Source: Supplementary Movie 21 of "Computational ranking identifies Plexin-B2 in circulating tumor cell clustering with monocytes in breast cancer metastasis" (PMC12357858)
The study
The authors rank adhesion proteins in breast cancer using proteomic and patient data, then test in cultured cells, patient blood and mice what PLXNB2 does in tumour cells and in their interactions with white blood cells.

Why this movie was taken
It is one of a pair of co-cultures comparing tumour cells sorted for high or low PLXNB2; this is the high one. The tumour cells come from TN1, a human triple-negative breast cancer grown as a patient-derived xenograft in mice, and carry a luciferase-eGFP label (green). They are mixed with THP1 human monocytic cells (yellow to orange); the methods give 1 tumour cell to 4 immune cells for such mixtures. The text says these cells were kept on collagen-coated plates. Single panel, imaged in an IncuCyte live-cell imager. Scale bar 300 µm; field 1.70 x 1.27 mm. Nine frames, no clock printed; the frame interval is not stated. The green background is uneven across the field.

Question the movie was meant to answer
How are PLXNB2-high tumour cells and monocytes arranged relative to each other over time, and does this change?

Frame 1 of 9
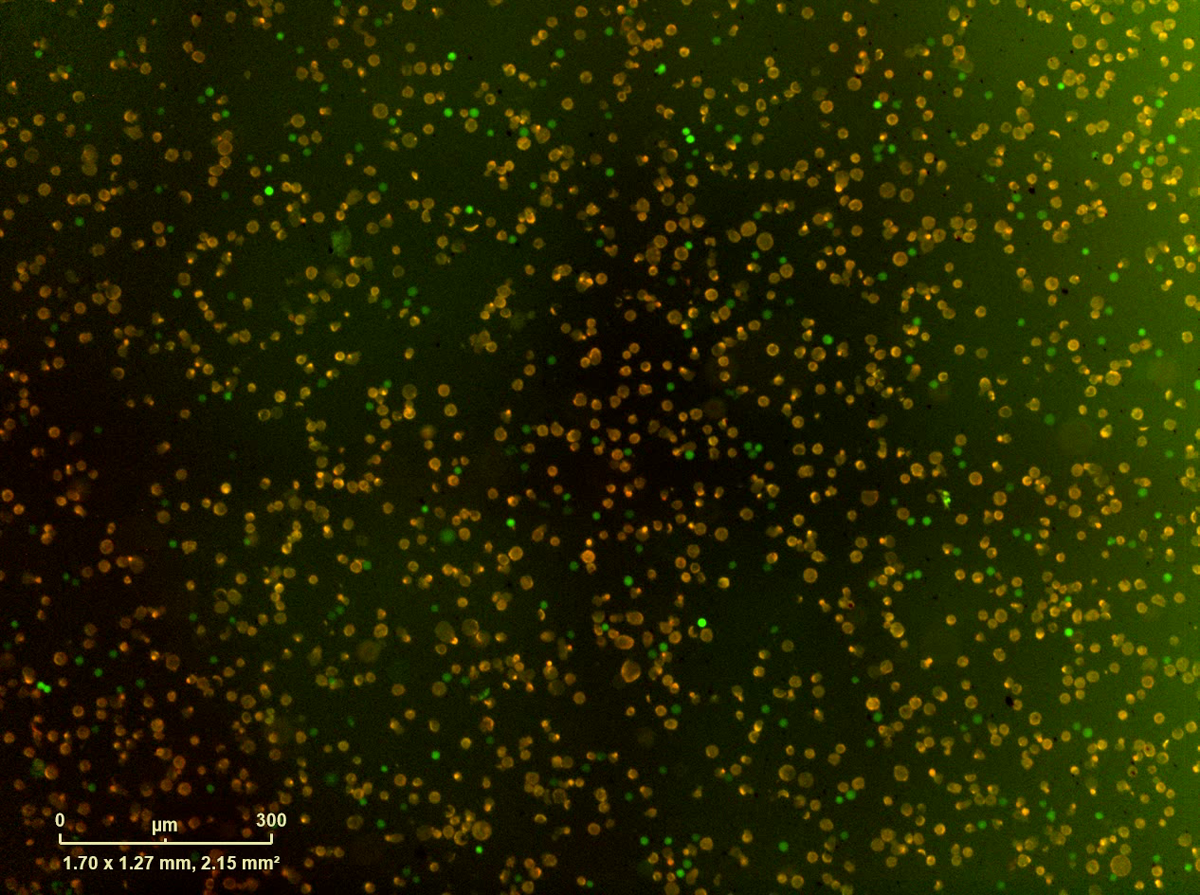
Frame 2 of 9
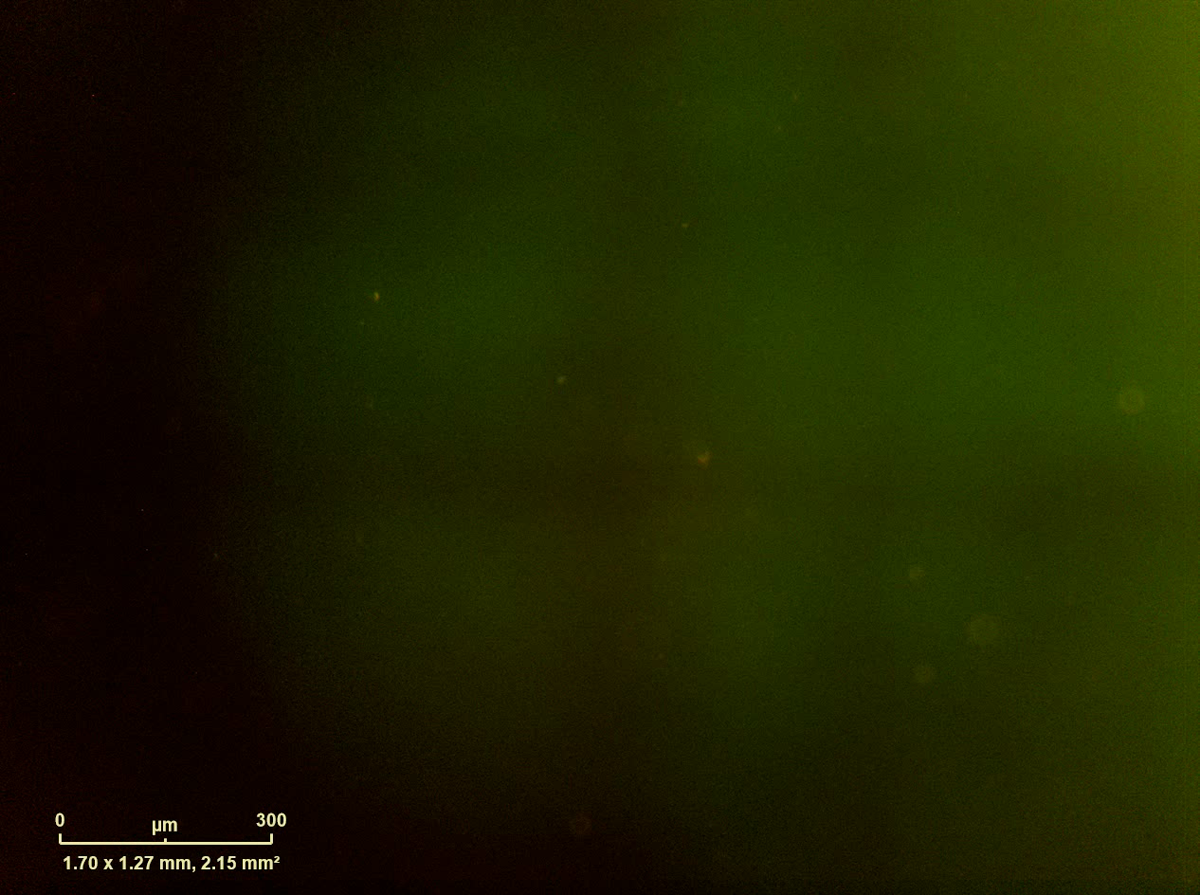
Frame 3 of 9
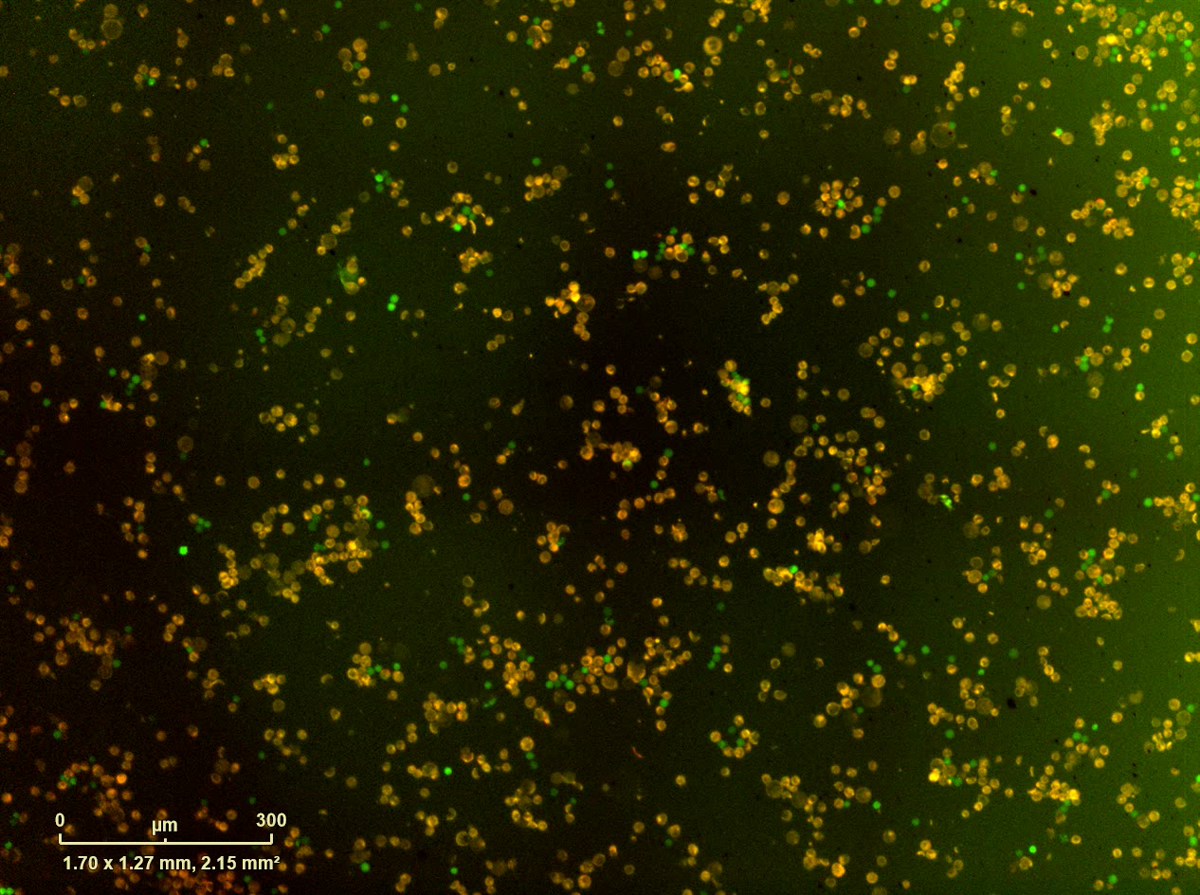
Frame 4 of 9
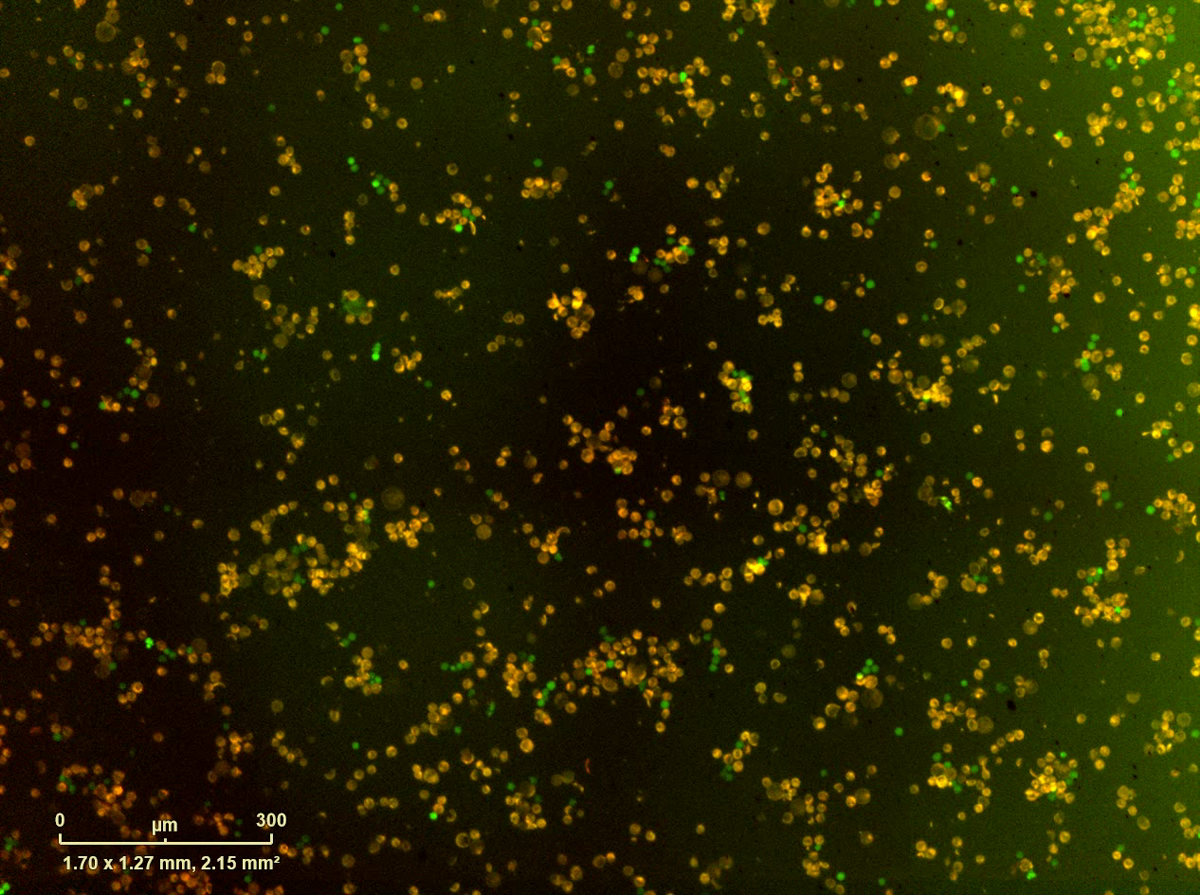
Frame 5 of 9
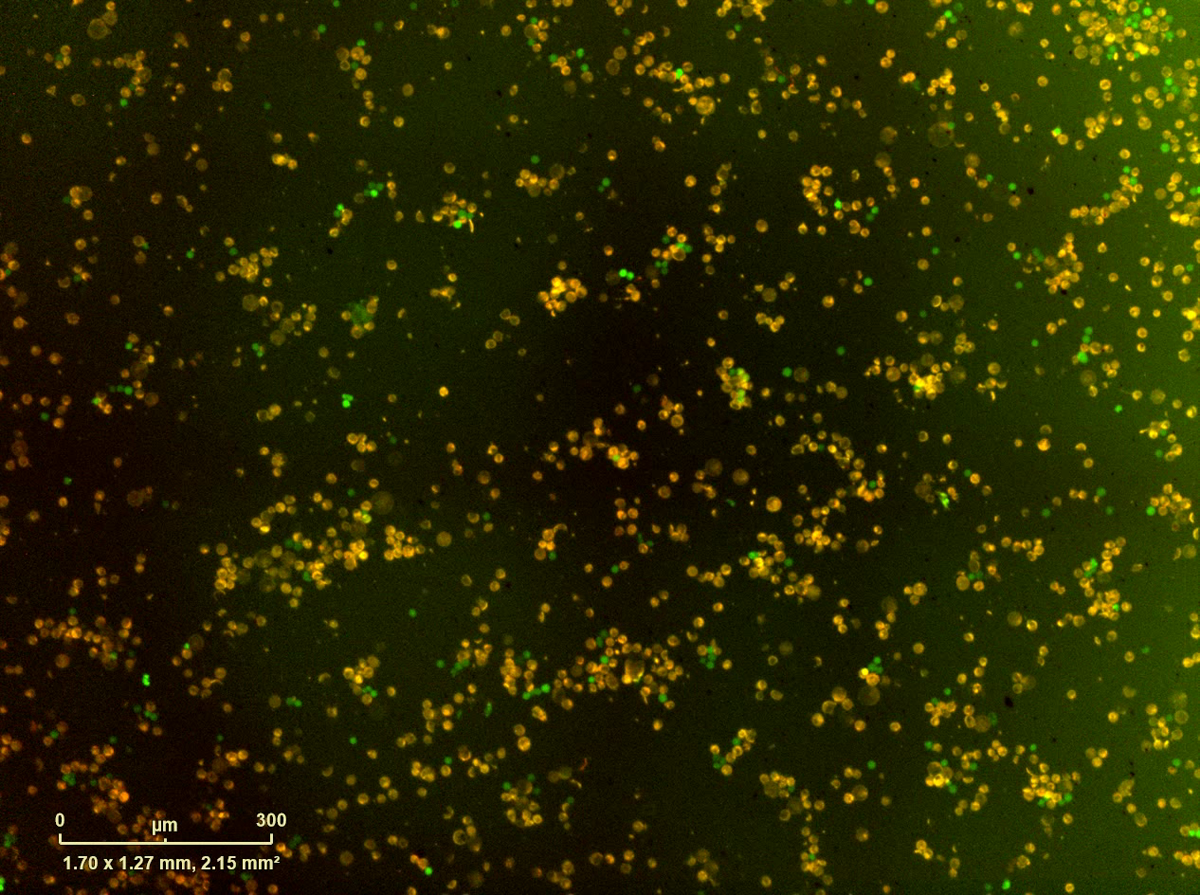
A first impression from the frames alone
A spread tumour cell gathers monocytes and carries them past stationary neighbours. This cell is bare in frame 1, bears about three monocytes by frame 3 and keeps monocytes to frame 8. It shifts about 45 µm between frames 3 and 4 and about 90 µm between frames 5 and 6, with its monocytes moving along while nearby monocytes hardly move. Attachment strong enough to survive transport would make a motile tumour cell a collector of monocytes, a route to mixed clusters that differs from monocyte chemotaxis. The joint movement is seen; crawling and traction are inferred. It is a single cell, matched across an unseen gap.

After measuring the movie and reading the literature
Tumour cell and monocytes shift together, cause unproven
One unusually broad tumour cell shifts tens of micrometres with a few monocytes at its edge, but round tumour cells and a monocyte-only group nearby move as far, so the movie does not show that the tumour cell crawled or pulled its companions, and passive drift is the likelier, though unproven, cause.

What cannot be decided comes first: the cause of the movement. That needs beads, fast imaging or a block of tumour motility, none of which exists here. My own direct test for local flow was not significant in 4 of 5 intervals.

What is seen is one broad, dim tumour cell, about 710-810 µm2 where round tumour cells are mostly 110-200 µm2, followed from frame 3 to frame 8 and probably the same as one in frame 1. Its five steps are 45, 13, 91, 8 and about 26 µm, with stage shift of only a few pixels. The first reader's distances are right.

The account of the riders needs narrowing. Monocyte number at the cell exceeds chance in 1 of 6 frames. One monocyte touching it in frames 4-5 was already there in frame 3 and is left in place afterwards. About three monocytes appear to stay from frame 6 to 8 by eye, but their positions change between frames 5, 6 and 8 and individual cells could not be matched.

Nor does joint travel need a spread tumour cell. One group of round tumour cells moved 72, 81 and about 89 µm in successive steps, and one monocyte group with no visible tumour cell moved about 131 µm and stayed together (match 0.87, next best 0.78; reverse 0.87 against 0.85). Movers in frames 3-6 share a general direction and the broad cell follows it in 3 of 5 steps. Nearby movers are somewhat more aligned than shuffled ones.

Against drift: in the 91 µm step only 1 of 51 other movers shares the broad cell's vector, so this match may be chance. In frames 4-5 the round group moved 81 µm but the broad cell only 13 µm. In frames 6-7 the cell went against the field (cosine -0.62). Most neighbours did not move, which fits either stuck neighbours or a self-propelled cell.

I put passive displacement of a weakly held aggregate at about 55%, crawling with attached monocytes at about 20%; both are inferences. The label "artefact" is the likelier class, not a demonstrated one.

The paper reports tumour-monocyte clustering in this assay as stills, area and number (Fig. 5j-k; Fig. S8h), not transport. Its methods leave open whether the plate was adhesive collagen or non-adhesive PolyHema. The low-PLXNB2 movie has 0 such cells, which from one case says nothing about PLXNB2. The nearest opened paper, PMC6706153, describes 3D macrophage-tumour co-migration.

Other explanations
1. The tumour cell crawls and takes bound monocytes along (about 20%). For: broad, changing shape; about three monocytes stay f6-f8; its step sizes are independent of the round group's in f4-f5; no significant like-moving neighbours. Against: round cells and a monocyte-only group travel as far; one toucher left behind; riders change sides. Traction and crawling not seen.
2. Monocytes crawl and move the tumour cell (about 12%). For: a monocyte-only group moved about 131 µm (n=1). Against: no consistent rider position relative to travel.
3. Chance encounters and exchange of monocytes in a crowd (about 13% as main account of the rider part). For: rider number exceeds chance in 1 of 6 frames, one bystander. Against: f6-f7 arrangement looks conserved by eye.
Stage shift is excluded for f3-f8. A dying or flattened cell body being swept along is a variant of passive drift; viability is not testable.

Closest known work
Nearest opened: PMC6706153 (passages): macrophages and breast tumour cells co-migrate in streams from spheroids into Matrigel. Same: tumour and myeloid cells moving together. Different: 3D, many cells, chemotactic loop cited; not one spread cell with riders in 2D.
PMC12357858 (source, opened): same assay and attachment; no transport claim.
PMC11809343 (opened, passages): breast tumour cell and neutrophil-like clusters with enhanced migration; different leucocyte and tethered platform.
PMC5946803 and PMC8358026: abstracts only, not opened.
Left as new if true: a single spread tumour cell moving attached monocytes; that is precisely the part the movie cannot establish.

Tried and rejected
Like-moving-neighbour test for flow: not significant in 4 of 5 intervals. Red template matching of all monocytes: 388-439 of about 740 above NCC 0.8 with a random-looking long tail; its movers showed no shared direction (R 0.07-0.18), which does not support flow either but is unreliable. Rotated templates failed to recover the broad cell's group in f3-f4, ranked a wrong place first in f4-f5 and f6-f7, and failed on a nearby slow cluster; the f5-f6 match (0.65, about 150 degree turn) is therefore weak and not used as proof of tumbling. The monocyte-only group beyond f5 was ambiguous and is not claimed. Green links are appearance based. Literature searches for a tumour cell hauling leucocytes gave no direct match.

